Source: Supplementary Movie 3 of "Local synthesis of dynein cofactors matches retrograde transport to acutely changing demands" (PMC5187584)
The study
The authors grow embryonic rat dorsal root ganglion (DRG) neurons in microfluidic chambers that separate distal axons from cell bodies, change nerve growth factor (NGF) in the axonal compartment only, and test how cargo transport in axons responds and what it depends on.

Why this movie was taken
It is the NGF-stimulation condition with vehicle, one of a set with baseline NGF, NGF withdrawal and protein synthesis inhibitors. Axons were kept in 5 ng/ml NGF for 24 h, pretreated with DMSO (vehicle) for 2 h, then given 100 ng/ml NGF plus LysoTracker Green for 15 min before filming. LysoTracker marks acidic vesicles, in axons mainly late endosomes and autophagosomes. Single panel, a field of live axons, apparently in false colour (dark blue low, green to yellow-white bright; colour scale not stated). Widefield imaging at 37 °C, one frame every 13 s for about 4 min (19 frames). No clock or scale bar is visible, and the direction of the cell bodies is not marked. The authors scored particles at least 1 µm across.

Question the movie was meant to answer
How do LysoTracker-positive particles behave in axons after NGF is raised: which stay put, which move, and in which direction?

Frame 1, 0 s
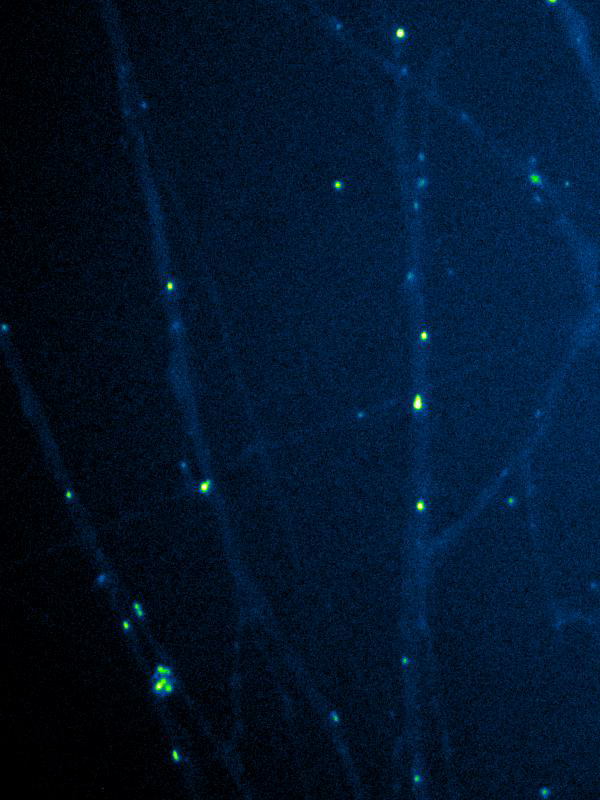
Sensory axons from embryonic rat DRG neurons run through this field as long, thin bundles and branches, far from their cell bodies. Late endosomes and autophagosomes gather worn or internalised material in such axons, and a proton pump acidifies them, which traps LysoTracker inside. In axons generally, microtubules point their plus ends away from the soma, so dynein hauls these organelles home for degradation while kinesins pull outward; a particle that pauses may have balanced, inactive or detached motors, or be tethered. NGF acts on TrkA receptors at the axon, and the experiment asks whether a sudden rise in NGF changes this traffic and, through the companion inhibitor conditions, whether new protein is needed.

About 15 min into stimulation, the axons hold sparse, separate acidic organelles strung along their length, varying widely in LysoTracker signal, which probably reflects differences in size, acidity and focus. In one axon bundle, several organelles are packed together beside fainter neighbours, perhaps in a swelling or where axons meet, a possible site of stalled cargo. A few particles lie off any visible axon, perhaps on neurites too thin to see or on debris. One frame cannot show which organelles are moving, and the direction of the soma is unknown.

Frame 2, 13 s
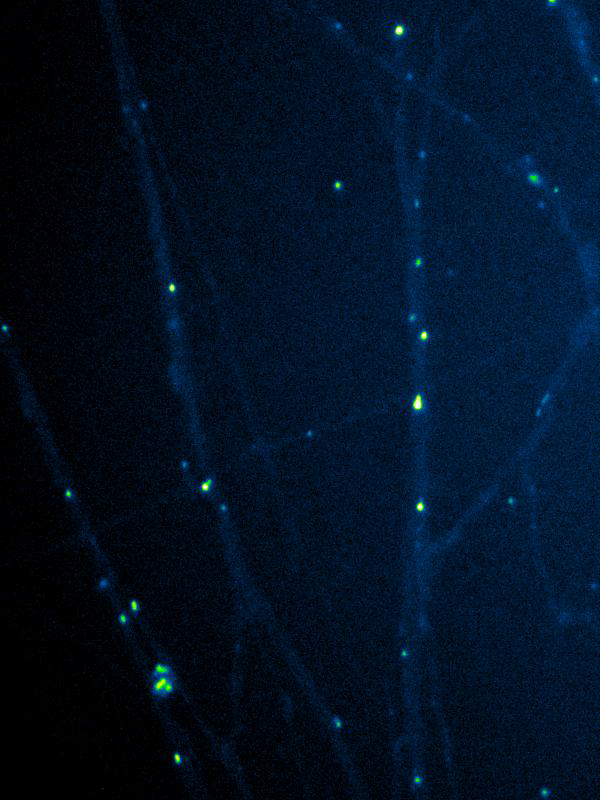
The axons are carrying a minority of their acidic organelles quickly while most stay parked, which fits motor-driven transport rather than diffusion. Within 13 s, a dim organelle on the thin neurite that crosses from the central bundle to the bundle left of it has travelled many times its own diameter away from the thicker central bundle. In that bundle, one organelle has left a group of three and others now appear further along. The simplest reading is two organelles moving the same way, though identities are uncertain across a 13 s gap. Faint, elongated signals on the side branch may be organelles blurred by moving during exposure.

The brightest organelles in the central bundle have not moved, nor has the packed cluster, whose neighbours shift only slightly. Large or crowded cargo may be tethered, or its dynein and kinesin may be inactive or opposed. Without the soma's direction, none of these runs can be called retrograde, and one interval cannot link them to NGF.

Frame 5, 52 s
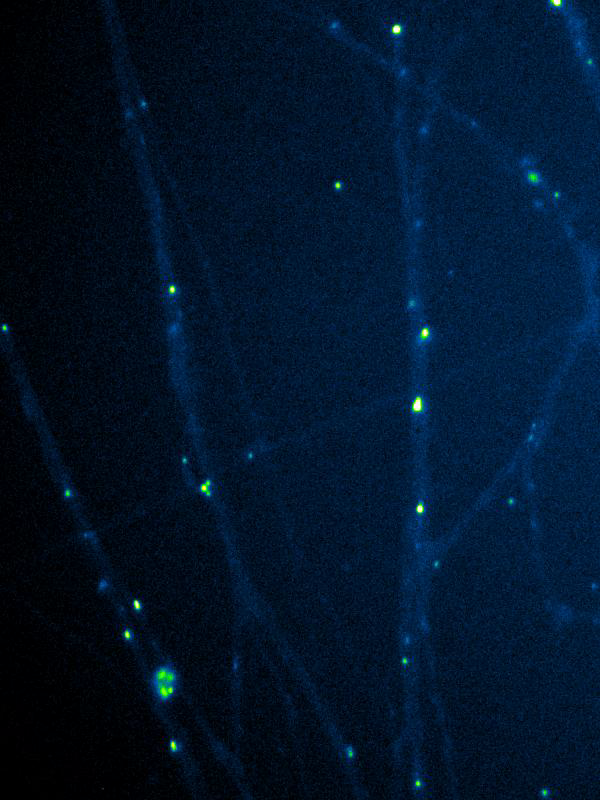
The axons are moving acidic organelles in both directions, in runs broken by pauses, as expected when dynein and kinesin share cargo. The organelle on the thin connecting neurite keeps travelling away from the central bundle until about 39 s, then stops just past the place where another thin neurite crosses, perhaps held at the crossing or at a break in its microtubule track. Along the side branch, faint organelles appear successively closer to the central bundle, and by 52 s one sits beside the bundle at the junction, the simplest reading being that it ran in, although identities are uncertain. In the upper central bundle, a dim organelle creeps the opposite way to the runs seen there earlier.

In the bundle left of centre, one organelle runs up to the bright stationary pair and stays, making a trio, while another travels the opposite way. Because bundles hold several axons, this could reflect opposing motors or axons of opposite polarity. The arrival shows that a mobile organelle can become parked; fusion is not evident.

The packed organelles rearrange into a rounder group without leaving, so they can shift locally inside a probable swelling, but are not exported. Most large, bright organelles elsewhere remain nearly stationary.

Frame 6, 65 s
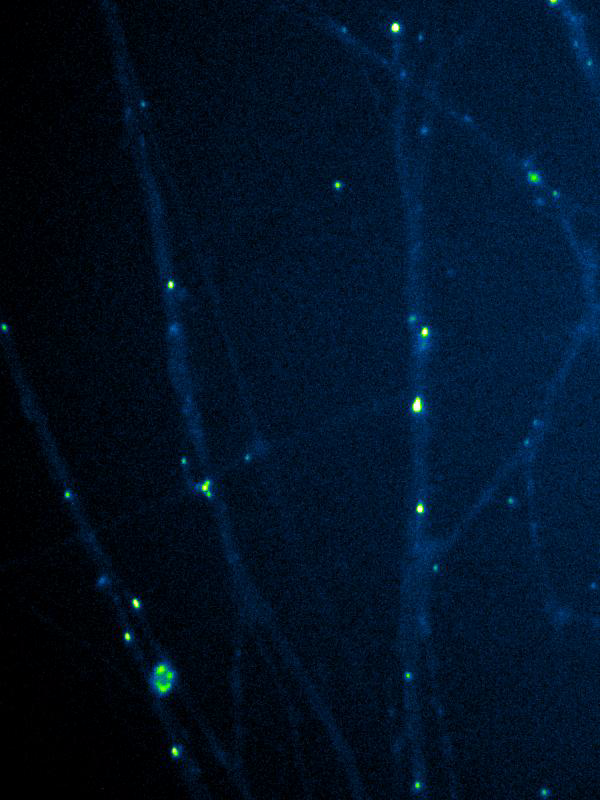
The axons move only a few acidic organelles far in this interval; most of their cargo pauses or creeps. On the branch below the trio in the bundle left of centre, the distant organelle is gone. It may have run out of the field, but to do so it must have gone at least three times as far as in its previous 13 s step, so loss of focus or signal is a real alternative. In the central bundle, one organelle advances a couple of its own diameters between stationary neighbours as a dimmer one just behind it disappears. The two may have met, or the dim one moved off; either way the bundle still supports transport and the parking is probably specific to individual cargo or axons.

The trio stays together, and the organelle on the connecting neurite barely moves from its stopping place, which supports a sustained pause there.

The packed organelles now lie around the rim of a rounded, dimmer centre. They may be shuffling around something bulky in the probable swelling, or may lie along one large compartment. This cluster and the organelle just beyond it shift slightly in opposite directions, so stage drift alone cannot explain the movement.

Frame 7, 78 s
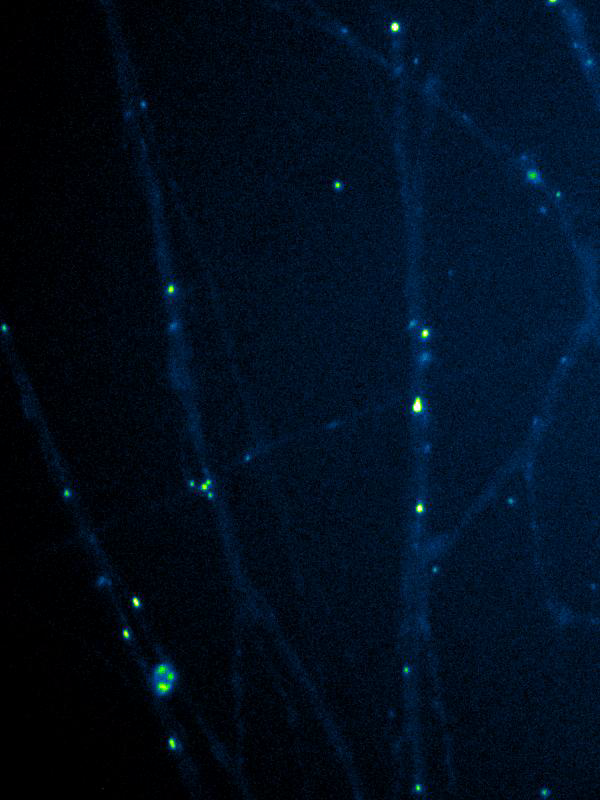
The axons bring a second dim organelle onto the thin connecting neurite while the first stays parked near the neurite crossing. The newcomer appears partway along as a faint streak, perhaps blurred by its own motion. Its entry was not captured, so it could have come from either end of that neurite. The neurite therefore probably still supports transport, and the parked organelle's stop looks particular to it or to the crossing.

In the bundle left of centre, a nearby organelle moves in beside the trio, whose members now resolve as separate spots. This supports clustering without fusion, perhaps at a local trap or where neurites meet. Dim organelles also change position along the central bundle and side branch, while the brightest there stay put.

The packed group persists as discrete acidic spots within a rounded, dimmer body, favouring several organelles in a swelling over one uniform compartment. The organelle just beyond creeps toward it, too slowly for a sustained motor-driven run.

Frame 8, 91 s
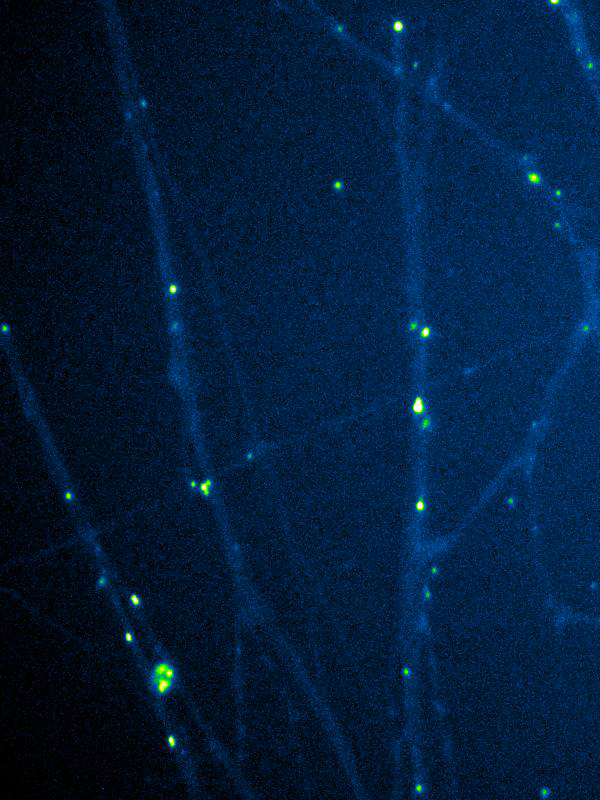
The axons keep shuttling their dim acidic organelles while the brightest cargo stays parked. The faint streak on the thin connecting neurite is gone, and a similar one now lies beyond the central bundle, on the same line. Most simply, one organelle ran across the bundle without entering it, opposite to its parked predecessor, although these could be two organelles. The neurite itself is visible continuing past the bundle, as this route requires.

In the central bundle, two dim organelles have left their places and others appear beside a bright stationary one and further along; identities are unclear, but mobile cargo evidently passes parked cargo. On the right-hand axons, short shifts go both ways.

The organelles beside the trio draw closer yet remain distinct, again clustering without clear fusion. The packed group stays put. Signal rises across the whole field, background included, so it is not evidence of acidification.

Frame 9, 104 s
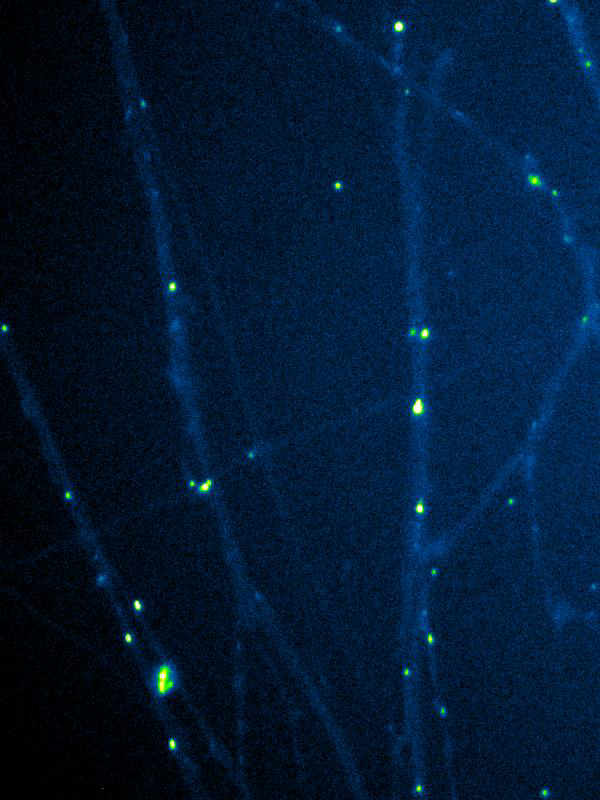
The axons keep running dim acidic organelles past parked ones, with most movement now in the central bundle. The dim organelle beside its brightest stationary one has left, and along the thin neurite flanking the lower bundle, organelles appear farther on, one at a site that was only faintly marked before. The simplest reading is successive runs away from the bright organelle, although a 13 s gap and focus leave identities uncertain. Near the top of this bundle a dim organelle also shifts along, and on the right-hand axon another moves on while its bright neighbour barely shifts. The streak beyond the bundle is gone, consistent with fast cargo that kept going.

The packed organelles draw into a tighter, elongated stack along the axon, so they rearrange inside the probable swelling without being exported. The organelle just beyond slips back slightly instead of creeping closer, so its small shifts look like jostling more than approach. The trio pivots and two members now overlap; this could be contact or fusion, which one frame cannot separate. The organelle near the neurite crossing remains parked.

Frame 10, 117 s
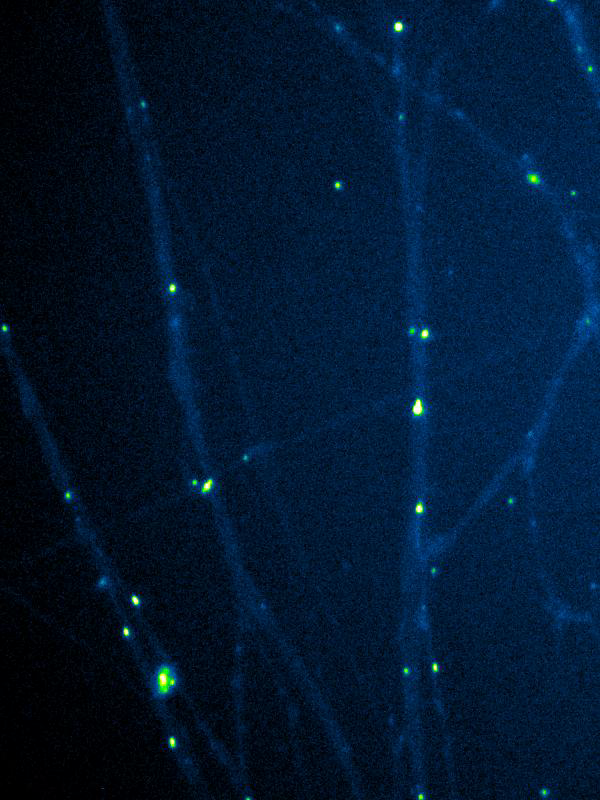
The axons keep carrying a few acidic organelles along the same routes. On the neurite flanking the central bundle, the brighter organelle advances farther from the parked ones, while the dimmer one ahead of it is gone, most simply because it ran out of the field. This supports the earlier run away from the parked cargo, at different speeds for different organelles. The dim organelle near the top of the bundle continues the same way, and a small one on the right-hand axon has pulled farther from its bright, nearly stationary neighbour.

The organelle near the neurite crossing edges onward toward the trio, but the step is within a diameter and may be jitter in a long pause. The trio's overlapping pair remains together, which favours lasting contact, but fusion is unproven. Two bright organelles on adjacent neurites near the packed group shift together by about a diameter while the group itself hardly moves. A local stretch of both axons may have slid, or each organelle may have stepped on its own. The packed group loosens into a rounder shape, with no visible export. A new organelle appears at the field edge, below the trio's bundle.

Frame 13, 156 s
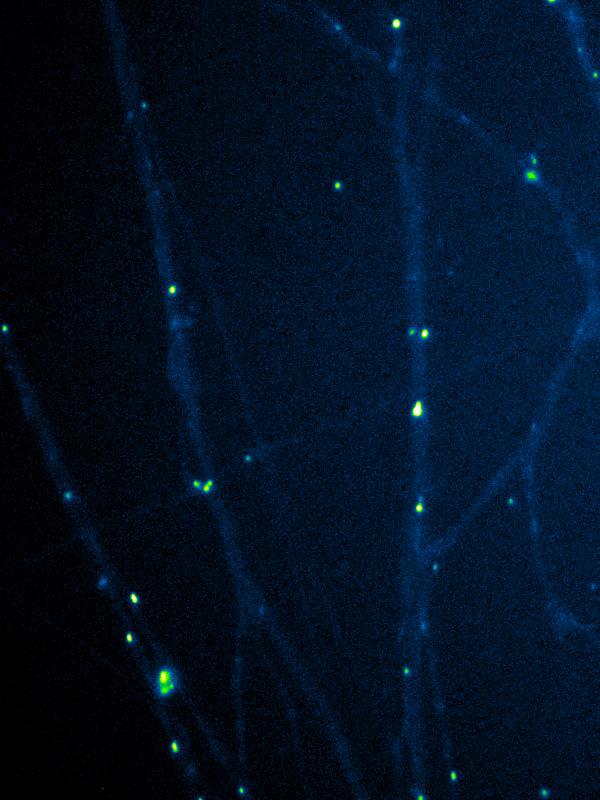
The axons sustain directed runs in a few organelles and reverse at least one, as expected if opposing motors share cargo. On the neurite flanking the central bundle, the brighter organelle keeps moving away from the parked ones and speeds up: each 13 s step is clearly longer than the last, perhaps because more motors engage or a restraint gives way. The dim organelle near the top of that bundle runs the same way, then is lost from view.

On the right-hand axon, the small organelle that had pulled away turns back and reaches its bright neighbour, where it can no longer be resolved separately; overlap and fusion look alike here.

The trio's overlapping pair resolves into touching spots again, which argues against fusion there. The organelle at the neurite junction does not go on, so its earlier step was not the end of its pause. The packed group divides into two lobes without export. Several parked organelles dim in place along with the background, so this is not evidence of lost acidity.

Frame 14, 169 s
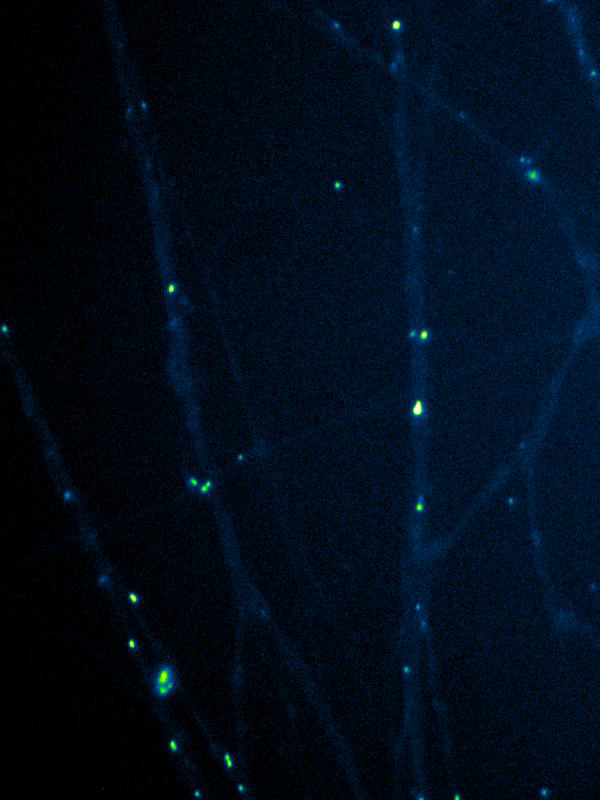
The axons bring in a large organelle on a fast run, showing that bright cargo can be mobile too. On the neurite leading away from the packed group, it appears with a strong, elongated signal, stretched along the neurite by motion blur or because two organelles lie in tandem. It probably entered from the nearby field edge, since the packed group keeps its main spots, but export from the group cannot be excluded.

The organelle by the neurite junction steps about its own diameter toward the trio, so it again seems to be creeping in its original direction. Of the bright pair on adjacent neurites near the packed group, only one shifts, toward the group, so this time it is probably moving within its axon.

On the neurite flanking the central bundle, the running organelle reaches the field edge. Dim organelles vanish and appear elsewhere in that bundle, while its brightest cargo stays parked. Dim spots are resolved beside the bright organelle on the right-hand axon; if they include its earlier companion, that argues against fusion.

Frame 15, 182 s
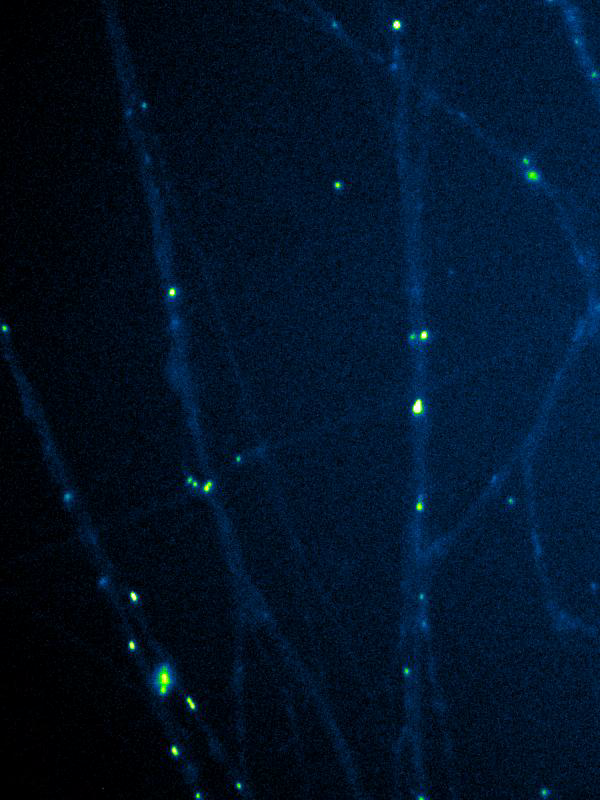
The axon carries its large, bright cargo on a sustained run toward the packed group: the elongated signal has covered many times its own width along the same neurite in 13 s. This weakens the export option I left open, because cargo from the group should be moving away. Two lobes are now visible along its length, which favours two organelles travelling in tandem, or one long one, over pure motion blur. Size and brightness alone therefore do not dictate parking.

The packed organelles close up into a compact mass with a smaller lobe, while the organelle just beyond slips slightly away, so its small shifts are not steadily directed.

Beside the trio, the outlying signal separates into two spots, so contact there was not complete fusion. The organelle near the crossing barely moves. A faint organelle on the side branch appears nearer the central bundle, consistent with continued traffic in that direction. The brightest cargo in the central bundle stays parked, but one parked organelle there, just above the side branch's junction, stays dimmer than before although its parked neighbours recover their signal. It may have lost some acidity or shed a companion, or tilted out of focus.

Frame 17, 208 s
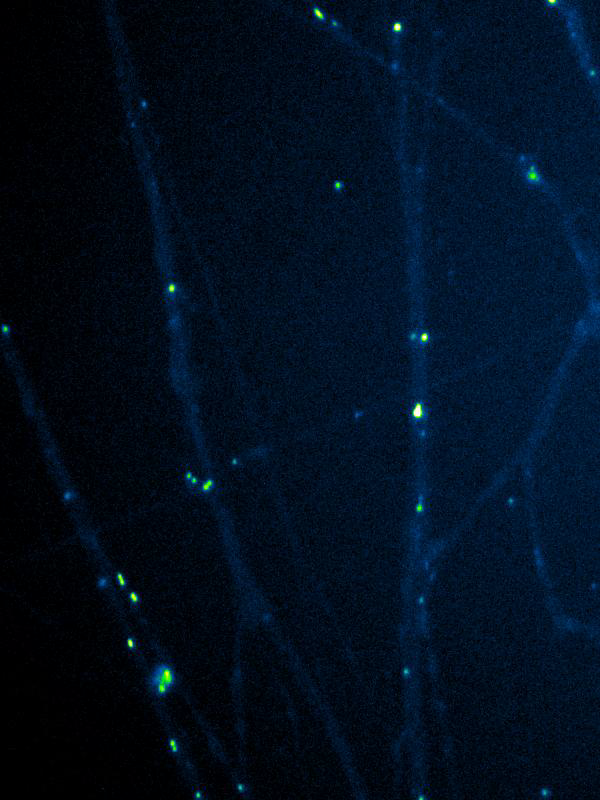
The axon carries its large tandem cargo straight past the packed group, then brakes it. In the first 13 s the elongated signal covers many times its own length and ends up just beyond a bright parked organelle; in the next 13 s it gains only about one length. Neither the swelling nor the parked organelle blocked it, perhaps because the cargo ran along a separate microtubule track or a neighbouring axon. The abrupt slowing suggests motors disengaging or meeting opposition. It keeps its shape, and the parked organelle stays put, so passing is simpler than an exchange of places or fusion.

On the side branch, a faint organelle apparently advances stepwise to the central bundle, as another seemed to do by 52 s, so this branch probably feeds cargo into the bundle repeatedly. Another appears on the thin connecting neurite, and a second bright, elongated organelle appears near the field edge on the axon that crosses the top of the central bundle. The packed organelles spread, then regroup without visible export, while the brightest central cargo remains parked.

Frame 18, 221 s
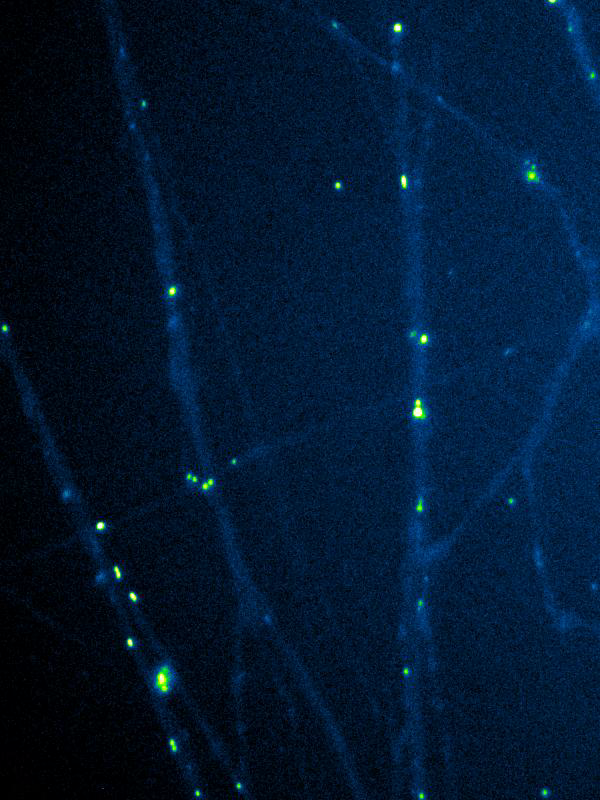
The axons are still delivering bright acidic organelles at speed while their parked cargo stays put. A bright, round organelle appears where the thin connecting neurite meets the axon carrying the tandem cargo. All its neighbours are still in place, so it probably ran in from outside the field, though its route is unknown. The tandem cargo only creeps onward, confirming that its fast run has given way to near-stalling.

In the upper central bundle, an elongated organelle appears as the one on the crossing axon vanishes. A faint neurite leaves the crossing axon just before the bundle and joins the bundle a little further along, so that organelle may have run in by this branch, needing no switch of track at the crossing; separate cargo remains possible. The faint organelle on the connecting neurite is gone and a similar streak lies on the same line beyond the bundle, again suggesting passage straight across.

The touching pair in the trio resolves more clearly into two spots, further evidence against fusion. The packed organelles tighten without visible export. The overall brightening includes background, so it does not report acidification.

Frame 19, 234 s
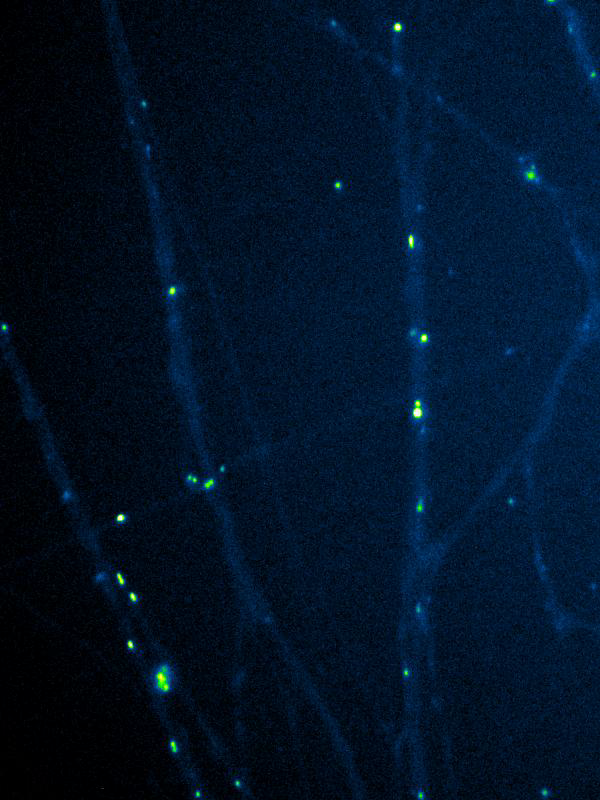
The axons end the movie still running bright cargo in several directions while most acidic organelles stay parked. In the central bundle, the elongated organelle that appeared near the top travels many times its width toward the bright parked pair, a directed run by an actively hauled organelle.

The bright round organelle leaves the axon crossing and moves along the thin connecting neurite toward the trio, so it probably arrived on that neurite rather than from the tandem cargo's axon. The organelle long held near the neurite crossing also steps toward the trio, from the opposite side. That thin path therefore carries opposing traffic, in one neurite or several. Beyond the central bundle, the faint elongated organelle on the same line stays where it was, so its run has stopped and its length is not just motion blur.

The tandem cargo slips back by about half its length while its neighbour stays put, which fits opposing motors or recoil against a tether. The packed group exports nothing visible.

Acidic cargo is thus mostly stationary, with a mobile minority going both ways. Retrograde bias and NGF dependence require the soma's direction and the companion movies.

